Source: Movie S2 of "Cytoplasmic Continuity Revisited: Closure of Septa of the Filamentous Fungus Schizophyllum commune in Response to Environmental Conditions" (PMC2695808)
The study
Hyphae of this basidiomycete are divided into compartments by septa, cross-walls with a central pore. The authors cut single compartments of living hyphae with a laser and watch the neighbouring compartment, to judge the state of the pore under different growth and stress conditions.

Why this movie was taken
It is one of six example movies of the laser-cutting test. Strain 4-8 was grown at 25°C in glass-bottom dishes on a thin layer of minimal medium; the medium or treatment for this movie, and which septum is tested, are not stated. It is a light microscope view from a PALM laser system, single panel, with no fluorescent marker described. Compartments were cut within 30 µm of the septum. The dot marks the laser position; the green and magenta squares are not explained and are probably software overlays. Scale bar 30 µm. Frame interval and duration are not given, and no clock is printed.

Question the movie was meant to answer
When one compartment is cut, what happens to the contents of the adjacent compartment across the septum?

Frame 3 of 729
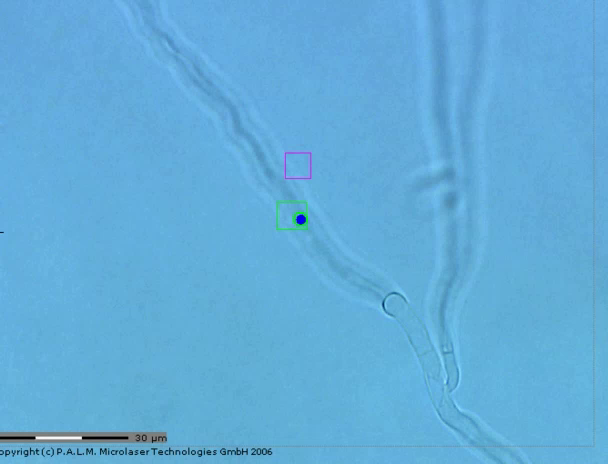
Hyphae of *Schizophyllum commune* are turgid tubes divided into compartments, whose cytoplasm can remain continuous through the central pore of each septum. In basidiomycetes generally, this is a dolipore: a barrel-shaped swelling around the pore, flanked by membranous septal pore caps. An open pore allows cytoplasm and organelles to be shared, but it also puts the neighbour at risk when one compartment is ruptured. The cut turns that risk into a test. Sudden pressure loss in the wounded compartment should draw the neighbour's contents through an open pore, whereas a plugged pore should hold them back.

Here the hyphae appear intact: walls are continuous, and no cytoplasm is visibly escaping near the laser mark, which sits on the long hypha's edge, so I read this as before the cut. The fork is in better focus than the upper hyphae, which blur as they leave the focal plane. A fine line across the short branch just above the fork is probably a septum, and a fainter line in the main hypha beside it may be another; the pores themselves cannot be resolved. The sharply outlined round body along the main hypha is ambiguous, perhaps a bulge, a vacuole or an out-of-plane bend. Which septum is being tested, and whether its pore is open, cannot yet be told.

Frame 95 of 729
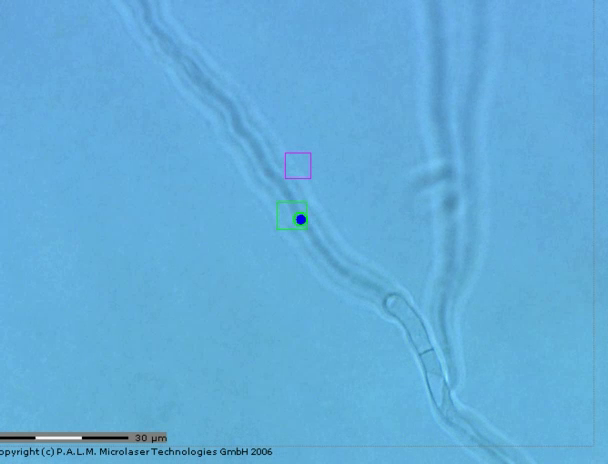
The hyphae show no response to injury over this interval: their outlines keep their course and width, nothing escapes near the laser mark, and no contents surge toward a septum. The compartments are therefore probably still uncut and under turgor. What changed is the focal plane, which moved from the short branch to the main hypha, so the fading of the branch septum is not a biological loss.

The faint line I noted in the main hypha now stands out as a complete cross-wall just above the fork, making it very likely a septum and a candidate for the test, although its pore remains unresolved. An oblique line on the fork side could be a vacuole boundary or an overlapping wall. The round body now runs smoothly into the tube above this septum, which favours a steep bend out of the plane over a vacuole. The laser mark still lies roughly 40 µm from this septum, beyond the stated cutting range, so the final cut site remains uncertain.

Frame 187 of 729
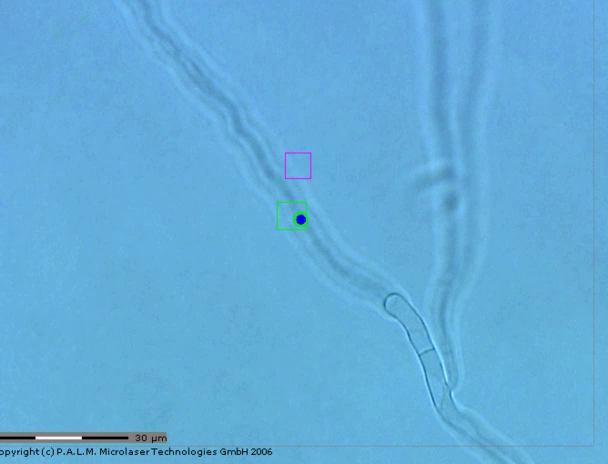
The hyphae still behave as intact, pressurised compartments. The tube keeps its width on both sides of the main-hypha septum, no cytoplasm spills into the medium, and no contents rush toward the cross-wall. The septum shows no clear bulging to either side, as expected if neighbouring compartments have similar turgor, though a stiff wall might also stay flat under a modest pressure difference. An unchanged septum therefore cannot tell us whether its pore is open or plugged.

The only possible internal change is on the fork side of the septum, where the oblique line has become fainter and seems to lie slightly further from the cross-wall. That weakly favours a vacuole boundary, which can shift within living cytoplasm, over an overlapping wall, but a small focus change could do the same. The laser mark has not moved closer, so this still reads as the pre-cut baseline.

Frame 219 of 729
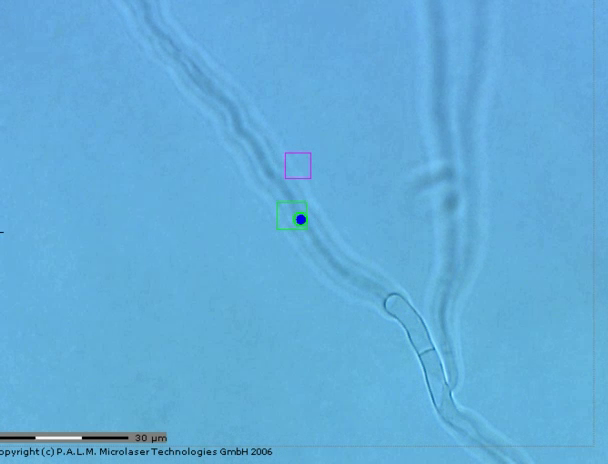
The hyphae do not visibly change over this interval, so the compartments still appear uncut and turgid. The tube keeps its width on both sides of the main-hypha septum, nearly 4 µm just on the mark's side and about 3.7 µm on the fork side. The cross-wall stays flat, and no cytoplasm leaks out or streams toward the pore.

The oblique line on the fork side of the septum has not shifted further, so it gives no sign of a moving organelle. It does separate two kinds of contents: the stretch next to the septum is slightly denser, while the lens-shaped region beyond the line is clear, with denser material again at the fork. That arrangement fits cytoplasm on either side of a large vacuole better than an overlapping wall, although the line itself stays faint.

This steadiness gives a useful baseline: a sudden contraction of the tube or a surge of contents after a cut would stand out against it. It says nothing yet about whether the septal pore is open or plugged.

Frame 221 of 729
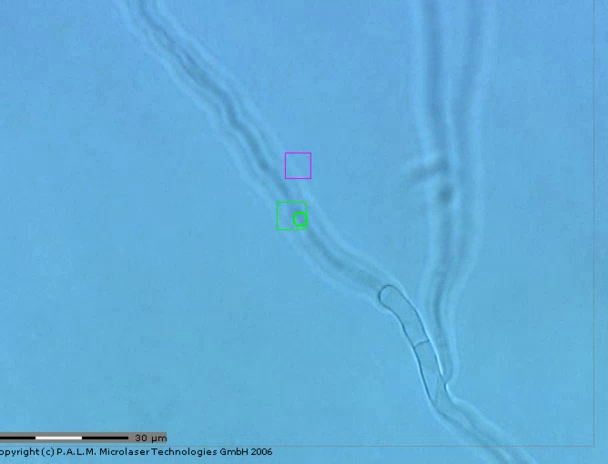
The hyphae show no injury response here. The whole network shifts about 2 µm in one quick step, and the main hypha, its septum and the separate blurred hyphae all move together by nearly the same amount. A compartment losing turgor should instead shorten or narrow locally, with the displacement falling off away from the wound. A stage move is therefore much more likely than contraction of the hypha, perhaps the operator starting to bring a cut site under the beam.

Within the hyphae, the tube keeps its width on both sides of the septum, the cross-wall stays flat, and nothing leaks out. The laser mark has lost its filled centre, which could mean a change of laser state, but the wall beside it shows no visible breach. The step brings the septum only slightly nearer the mark, still beyond 30 µm, so the compartments are probably uncut and the pore remains untested.

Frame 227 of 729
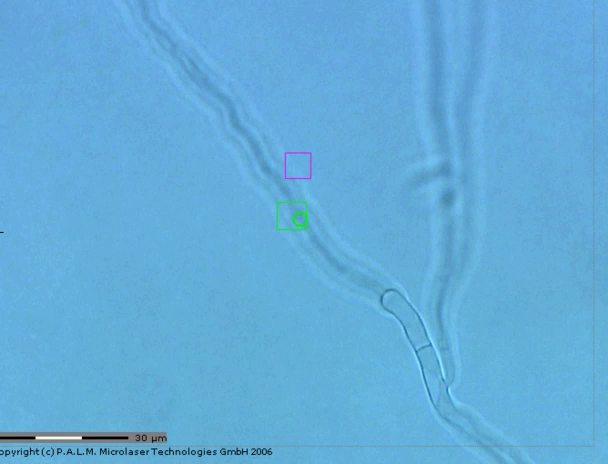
The hyphae still show no wound response. They hold still at first, then the whole network shifts by about 1 µm late in the interval. The septate hypha and the separate blurred hyphae move together, so this again looks like a stage step rather than one compartment shrinking as it loses turgor.

Across the main-hypha septum, the tube keeps its width on both sides and the cross-wall stays flat. The oblique line near the fork moves with the walls rather than sliding within the tube, so it gives no sign of vacuole or cytoplasmic flow. No material spills out beside the laser mark.

This shift carries the septum slightly away from the mark, leaving it nearly 40 µm off. That weakens my earlier guess that the operator was bringing a cut site under the beam. The compartments are probably still uncut, and the state of the pore remains untested.

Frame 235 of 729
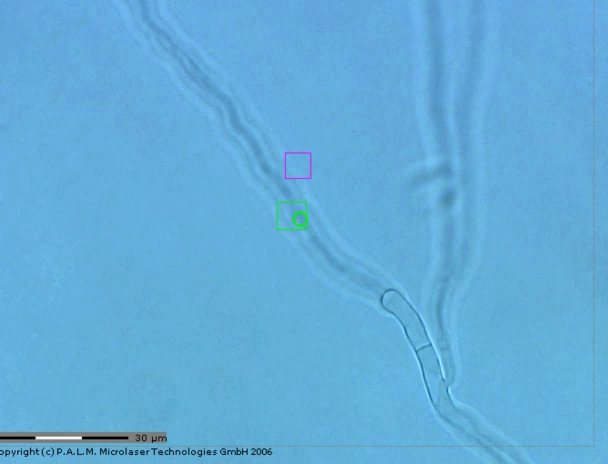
The hyphae did not visibly change over this interval, so their compartments still look intact and under turgor. The main-hypha septum stays flat and keeps its place, and the tube is equally wide on either side of it. No cytoplasm leaks into the medium or streams toward the cross-wall, and the wall beside the laser mark shows no breach. The hyphae also hold their position after the last shift instead of continuing to creep or shorten. That fits a finished stage step better than a compartment slowly losing pressure.

The short dark tick at the field edge vanishes abruptly without drifting or spreading, which supports my reading of it as a software overlay rather than released cell material. With the septum still nearly 40 µm from the mark and no wound visible, the pore remains untested.

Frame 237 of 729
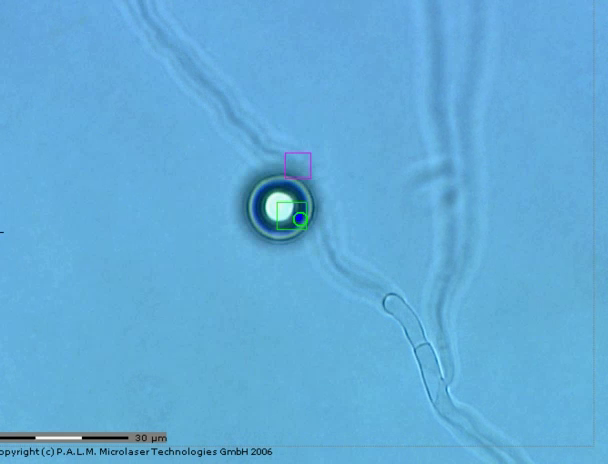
The laser has fired into the long hypha, and its compartment has lost turgor. A smooth, refractile sphere about 14 µm wide appears abruptly at the mark. It is probably a gas or vapour bubble made by the pulse rather than escaping cytoplasm. The hypha bows around it, while the bubble hides the wound itself.

The mechanical response reaches the septum at once. Between the bend and the septum the cut-side tube narrows from about 3.8 to 3.3 µm, while the tube on the far side keeps its width of about 3.7 µm. The cross-wall, flat until now, bows about 0.6 µm toward the wound. A tube that slims only on the cut side of an arching septum is what a pressure drop there, with turgor held by the neighbour, should produce. The bend moves about 1 µm toward the septum and the far part of the hypha recoils by nearly as much the other way. The separate hyphae move less than about 0.6 µm and not all in one direction, so this is a local response rather than a stage step, although the bubble's push could contribute to the displacement.

No contents visibly surge through the septum, which tentatively favours a plugged pore, but it is too early to decide. I had expected the cut nearer this septum; it came at the existing mark, still roughly 40 µm away.

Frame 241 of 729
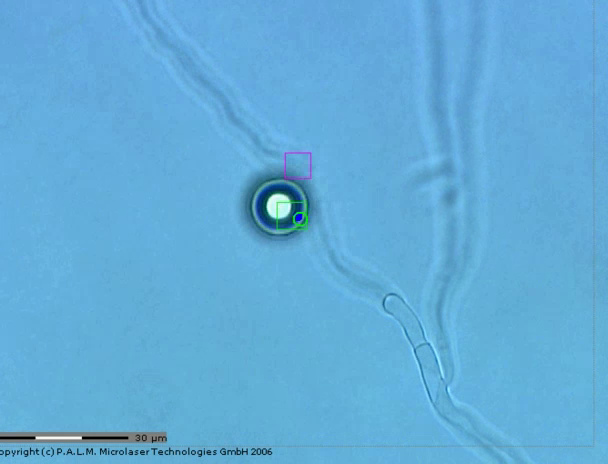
The wounded hypha holds its post-cut state, with no visible transfer of contents from the neighbouring compartment. The bubble at the laser site shrinks from about 14 to 12 µm in one quick step. It stays a smooth sphere, as expected of gas dissolving or vapour condensing into the medium. Expelled cytoplasm would more likely spread or look granular, so this strengthens the bubble reading.

The shrinkage also partly tests whether the bubble had pushed the hypha. The bend between wound and septum does not visibly spring back, which modestly favours shortening from lost turgor, although the remaining bubble could still hold the tube aside.

The cross-wall keeps its slight dome toward the wound, and the compartment beyond it neither narrows nor sends a visible stream through the septum. The neighbour has probably kept its pressure behind a plugged pore. A slow leak through the pore could still escape notice, and the bubble continues to hide the breach.

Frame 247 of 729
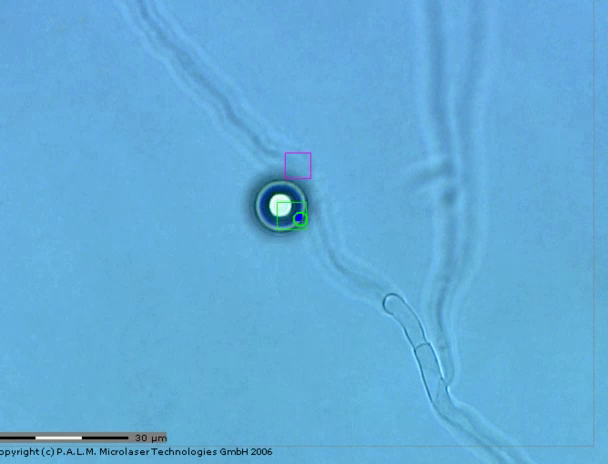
The wounded hypha stays in its post-cut state, with no sign that the neighbouring compartment is emptying through the septum. The cross-wall keeps its slight dome toward the wound, the tube beyond it remains as wide as before, and the oblique line near the fork does not slide toward the pore. This persistence fits a plugged pore holding pressure in the neighbour, though nearly clear cytoplasm could still seep through unseen.

The bubble shrinks again, from about 12 to 11 µm, after first holding steady. Its edge next to the hypha stays put while the opposite edge retreats, so it is probably stuck to the wall near the cut as its gas dissolves. The bend between wound and septum still does not relax as the bubble shrinks. This adds a little weight to shortening from lost turgor, but contact with the bubble could still hold the hypha aside, and the breach remains hidden.

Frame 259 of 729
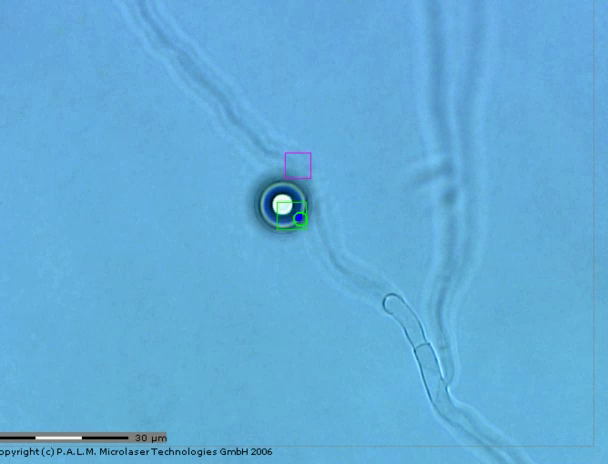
The wounded hypha keeps its post-cut form, and the compartment beyond the septum still shows no sign of emptying. The cross-wall keeps its slight dome toward the wound, the tube beyond it stays as wide as before, and the oblique line near the fork does not slide toward the pore. With no visible stream or wall collapse, the neighbour is probably still holding pressure behind a plugged pore, although slow seepage of clear cytoplasm would not show.

The bubble shrinks further, from about 11 to 10 µm, again by drawing in mainly from the side away from the hypha, as expected of gas dissolving while stuck near the wound. The tube beside it may settle very slightly toward it, but this is at the limit of what the blur allows. The bend nearer the septum does not move back, so shortening from lost turgor remains the better explanation for its earlier displacement. The breach itself is still hidden.

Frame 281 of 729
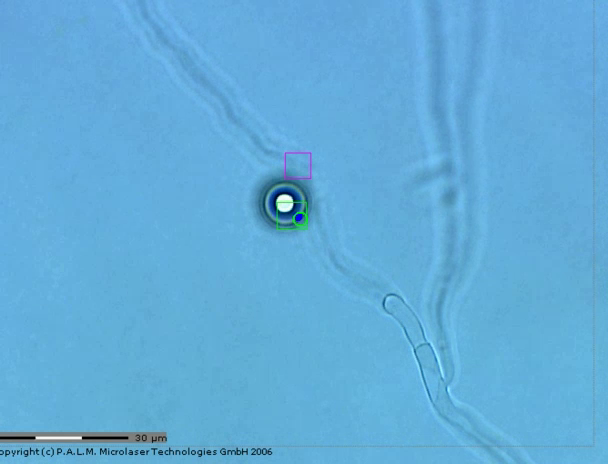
The wounded hypha remains in its post-cut state, and the neighbouring compartment still shows no sign of draining. The tube beyond the septum keeps its width, the cross-wall stays in place with its slight dome toward the wound, and no contents visibly move toward the pore. The longer this lasts, the harder it is to reconcile with a wide-open pore, since an unobstructed neighbour under turgor should discharge soon after the breach. A plugged pore therefore remains the likelier state, although slow seepage of clear cytoplasm cannot be excluded.

The bubble shrinks gradually from about 10 to 9 µm, again mostly from the side away from the hypha. Its shrinkage has slowed since the cut, which probably means that hot vapour condensed first and the remaining gas is now dissolving into the medium. The bend nearer the septum does not clearly relax, and the breach is still hidden.

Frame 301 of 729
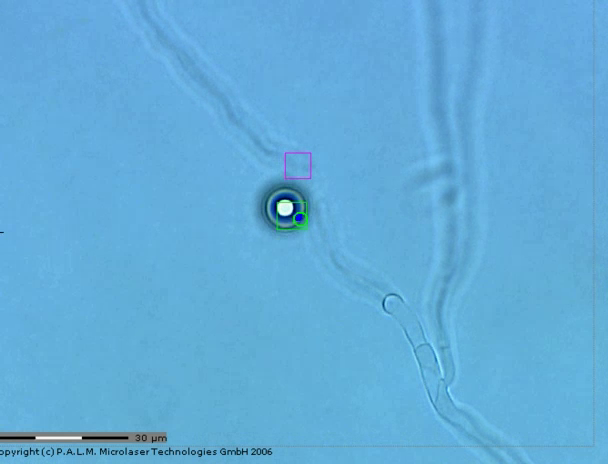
The wounded hypha holds its post-cut shape, and the neighbouring compartment still shows no discharge. Beyond the septum the tube keeps its width and the cross-wall its place, with no granules or stream moving toward the pore. Late in the interval the focus shifts back toward the short branch, whose own septum becomes visible again. The sharper oblique line near the fork is therefore an optical change, not vacuole movement, and the cross-wall's dome is harder to judge. A plugged pore still fits best, on the evidence of the neighbour not emptying rather than on wall curvature.

The bubble shrinks only slightly, to about 8.5 µm, but slides about 1 µm along the hypha toward the septum in small steps. Its attachment to the wall is probably slipping as gas dissolves, so it is less firmly anchored than I suggested. The bend nearer the septum does not follow or spring back, which weakens the idea that the bubble is holding the hypha aside.

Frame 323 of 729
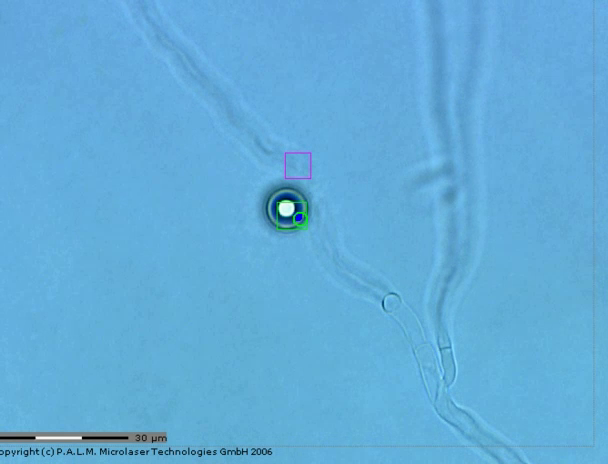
The wounded hypha stays in its post-cut state, and the neighbouring compartment still shows no discharge: the tube beyond the septum keeps roughly its width and course, and no granules or stream head toward the pore. A plugged pore remains likelier than a wide-open one, but this interval adds little, because the focus moves on to the short branch. The main-hypha cross-wall fades with that shift, which is not a loss of the septum, and its dome can no longer be judged. The branch's own septum is now sharp and looks flat, with no sign that its compartments are affected.

The same focus change turns the round outline at the bend into a complete ring. That is what a tube running steeply through the focal plane would show in cross-section, so it strengthens the bend reading.

The bubble barely changes size, so its gas is now dissolving very slowly. It creeps less than 1 µm toward the hypha, without the bend following, and the breach remains unresolved.

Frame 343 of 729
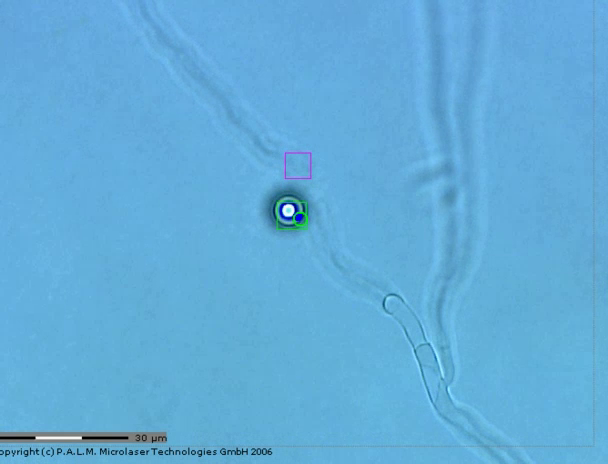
The neighbouring compartment still appears full and pressurised well after the cut. As focus returns to the main hypha, the cross-wall reappears as a complete septum, clearly arched toward the wound. The tube on its far side remains as wide as before and looks slightly fuller than the wounded side. An arch held this long suggests a sustained pressure difference, with the neighbour's turgor pushing the septum into the depressurised compartment. This renews the support I had set aside while the wall was blurred, and makes a plugged pore more likely. The plug itself is unresolved, and very slow seepage remains possible.

The oblique line returns on the fork side at nearly its old position, so no boundary there has been swept toward the pore. The branch septum fades only because it leaves focus.

The bubble's bright rim tightens in step with the refocusing, so its apparent shrinkage cannot be read as faster gas dissolution. The cut-side bend does not recover, and the breach remains hidden.

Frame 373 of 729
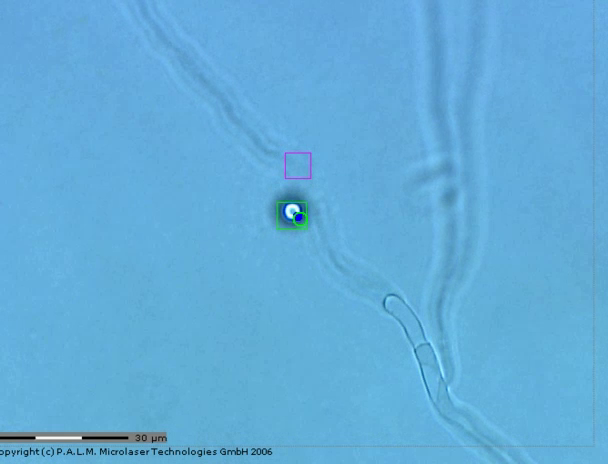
The neighbouring compartment still holds its contents, and the septum continues to withstand the pressure change on the cut side. The cross-wall stays arched toward the wound. The tube beyond it does not narrow, and no granules or stream move toward the pore. Once the focus settles early in the interval, the septum stays sharp. This makes it a better test than the blurred stretches, and it still favours a plugged pore, although slow seepage of clear cytoplasm would not show. The lines on the fork side change with that refocusing and give no clear sign of a vacuole being drawn toward the septum.

The bubble loses roughly a quarter of its width, and most of its gradual shrinkage comes while the hyphal focus is steady. Its gas is therefore probably still dissolving, again with the edge away from the hypha drawing in. The bend between wound and septum does not spring back even now, which further weakens the idea that the bubble pushed it aside and favours shortening from lost turgor.

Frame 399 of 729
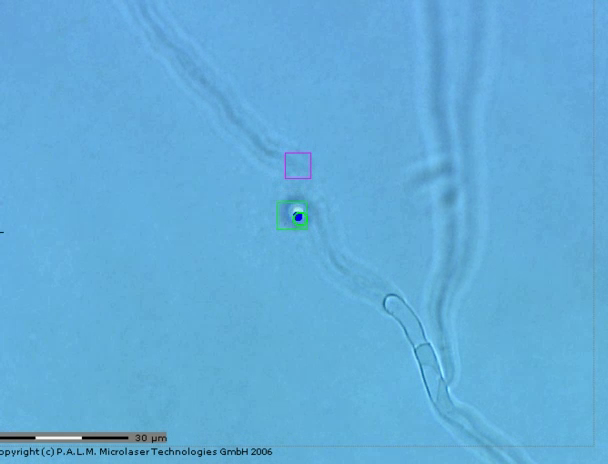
The neighbouring compartment still holds its contents while the gas at the wound almost disappears. The cross-wall stays arched toward the cut, the tube beyond it keeps its width, and no stream or granules move toward the pore. This continues to favour a plugged pore, with slow clear seepage still possible.

The bubble shrinks gradually at first, then quickly late in the interval, leaving a faint patch about 2–3 µm wide beside the laser mark. Such a speed-up is expected of a dissolving bubble, because surface tension raises the gas pressure as the radius falls.

With the bubble nearly gone, the bend between wound and septum still does not spring back. A sustained push can no longer explain its displacement, which leaves shortening from lost turgor as the better account, although a shove at the moment of firing followed by sticking to the medium remains possible. The hypha at the cut is too blurred to show the breach, and no plume of cytoplasm appears as the bubble clears.

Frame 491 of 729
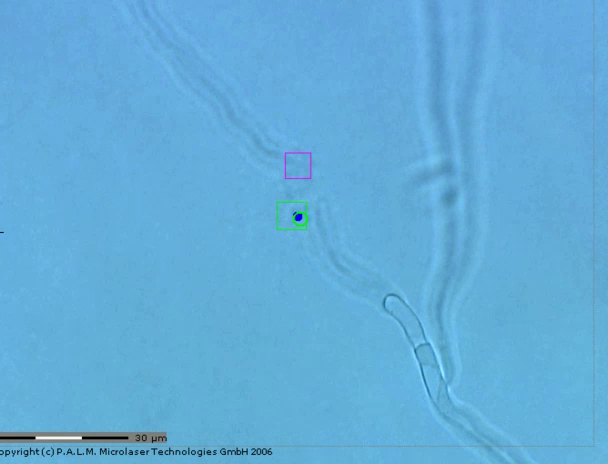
The wounded hypha now looks completely severed, and what remains inside its septum-side piece has begun to creep toward the wound. Between bend and septum, faint internal features slide away from the septum at about 0.03 µm per frame. Late in the interval a thin boundary separates from the wounded face of the cross-wall, lying about 2 µm from it by the end. The walls and septum stay still, so the contents move rather than the hypha. They may be residual cytoplasm pulling back from the septum, or be pushed by clear fluid seeping through the pore.

The last of the bubble vanishes early, exposing a gap of roughly 10 µm where the tube ran continuously before firing. On the septum side the tube ends in a blunt stump beside the laser mark; on the other side it fades out near the square. Some of the apparent gap could be blur, but the broken outline persists in the same place. Neither stump shows a growing plume, only a faint smudge between them that could be debris or residual cytoplasm.

The cross-wall stays arched toward the wound, and the tube beyond it does not collapse. With one compartment open to the medium, this still argues against a wide-open pore, but the slow drift makes seepage a live alternative to complete closure.

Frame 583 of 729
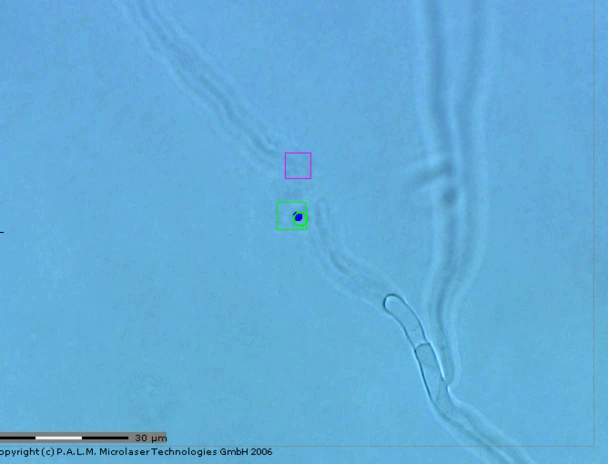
The wounded compartment is still changing inside: its remaining contents withdraw from the septum toward the wound. The thin boundary is now a curved line across the tube and moves from about 2.3 to 3.7 µm from the cross-wall, at about 0.016 µm per frame, roughly half the earlier speed. It bulges toward the septum, like the rounded end of a residual mass of cytoplasm, and leaves clear space behind it. Retraction of dying cytoplasm fits that shape. The clear space must fill with something, however, either medium entering the open or permeable wounded piece, or fluid seeping slowly across the septum.

The neighbour itself shows no discharge. The cross-wall stays arched toward the wound, the tube beyond it does not progressively narrow, and its vacuole boundary is not swept to the pore. The gap between the stumps keeps its width, and no distinct plume leaves them.

This combination excludes a rapid, large loss but not a slow one. The lack of any visible surge at firing means the pore was either closed beforehand or largely sealed very quickly after the pressure fell. Fungi of this group, the Agaricomycotina, have a septal pore cap that helps to block the pore [PMC10023807].

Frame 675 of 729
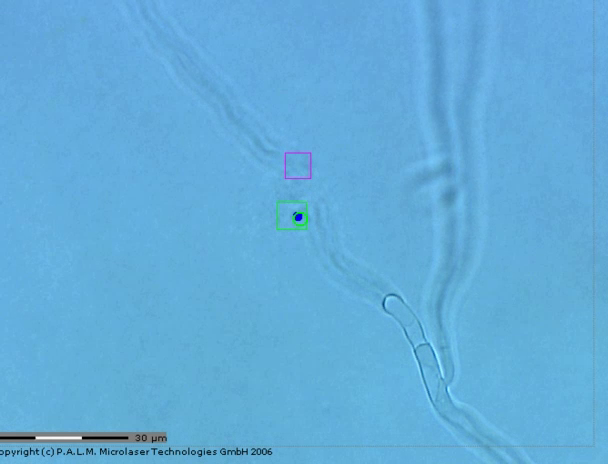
The remaining contents of the wounded compartment continue to pull away from the septum, while the neighbour still shows no bulk loss. The curved boundary is now about 5.1 µm from the cross-wall, up from 3.7 µm, and advances toward the bend at about 0.015 µm per frame. It keeps its rounded face toward the septum, and no granules or stream emerge from the pore into the clear space behind it. Retracting cytoplasm remains the more natural reading, with slow entry of clear fluid through the pore as the alternative.

The cross-wall remains arched, and the tube beyond it is about as wide as before, which still points to turgor held there. The neighbour's cytoplasm shows a few small refractile bodies beside its clear vacuole, perhaps small vacuoles, although slight focus changes could reveal them. The severed ends neither extend nor close, so the interval shows no repair or regrowth.

One caution is that the round outline at the bend lies only about 25 µm from the laser mark, whereas the cross-wall is nearly 40 µm away. A sealed septum hidden there is unlikely, because the tube between bend and cross-wall slimmed at the cut and the cross-wall arched, so the pressure drop passed the bend.

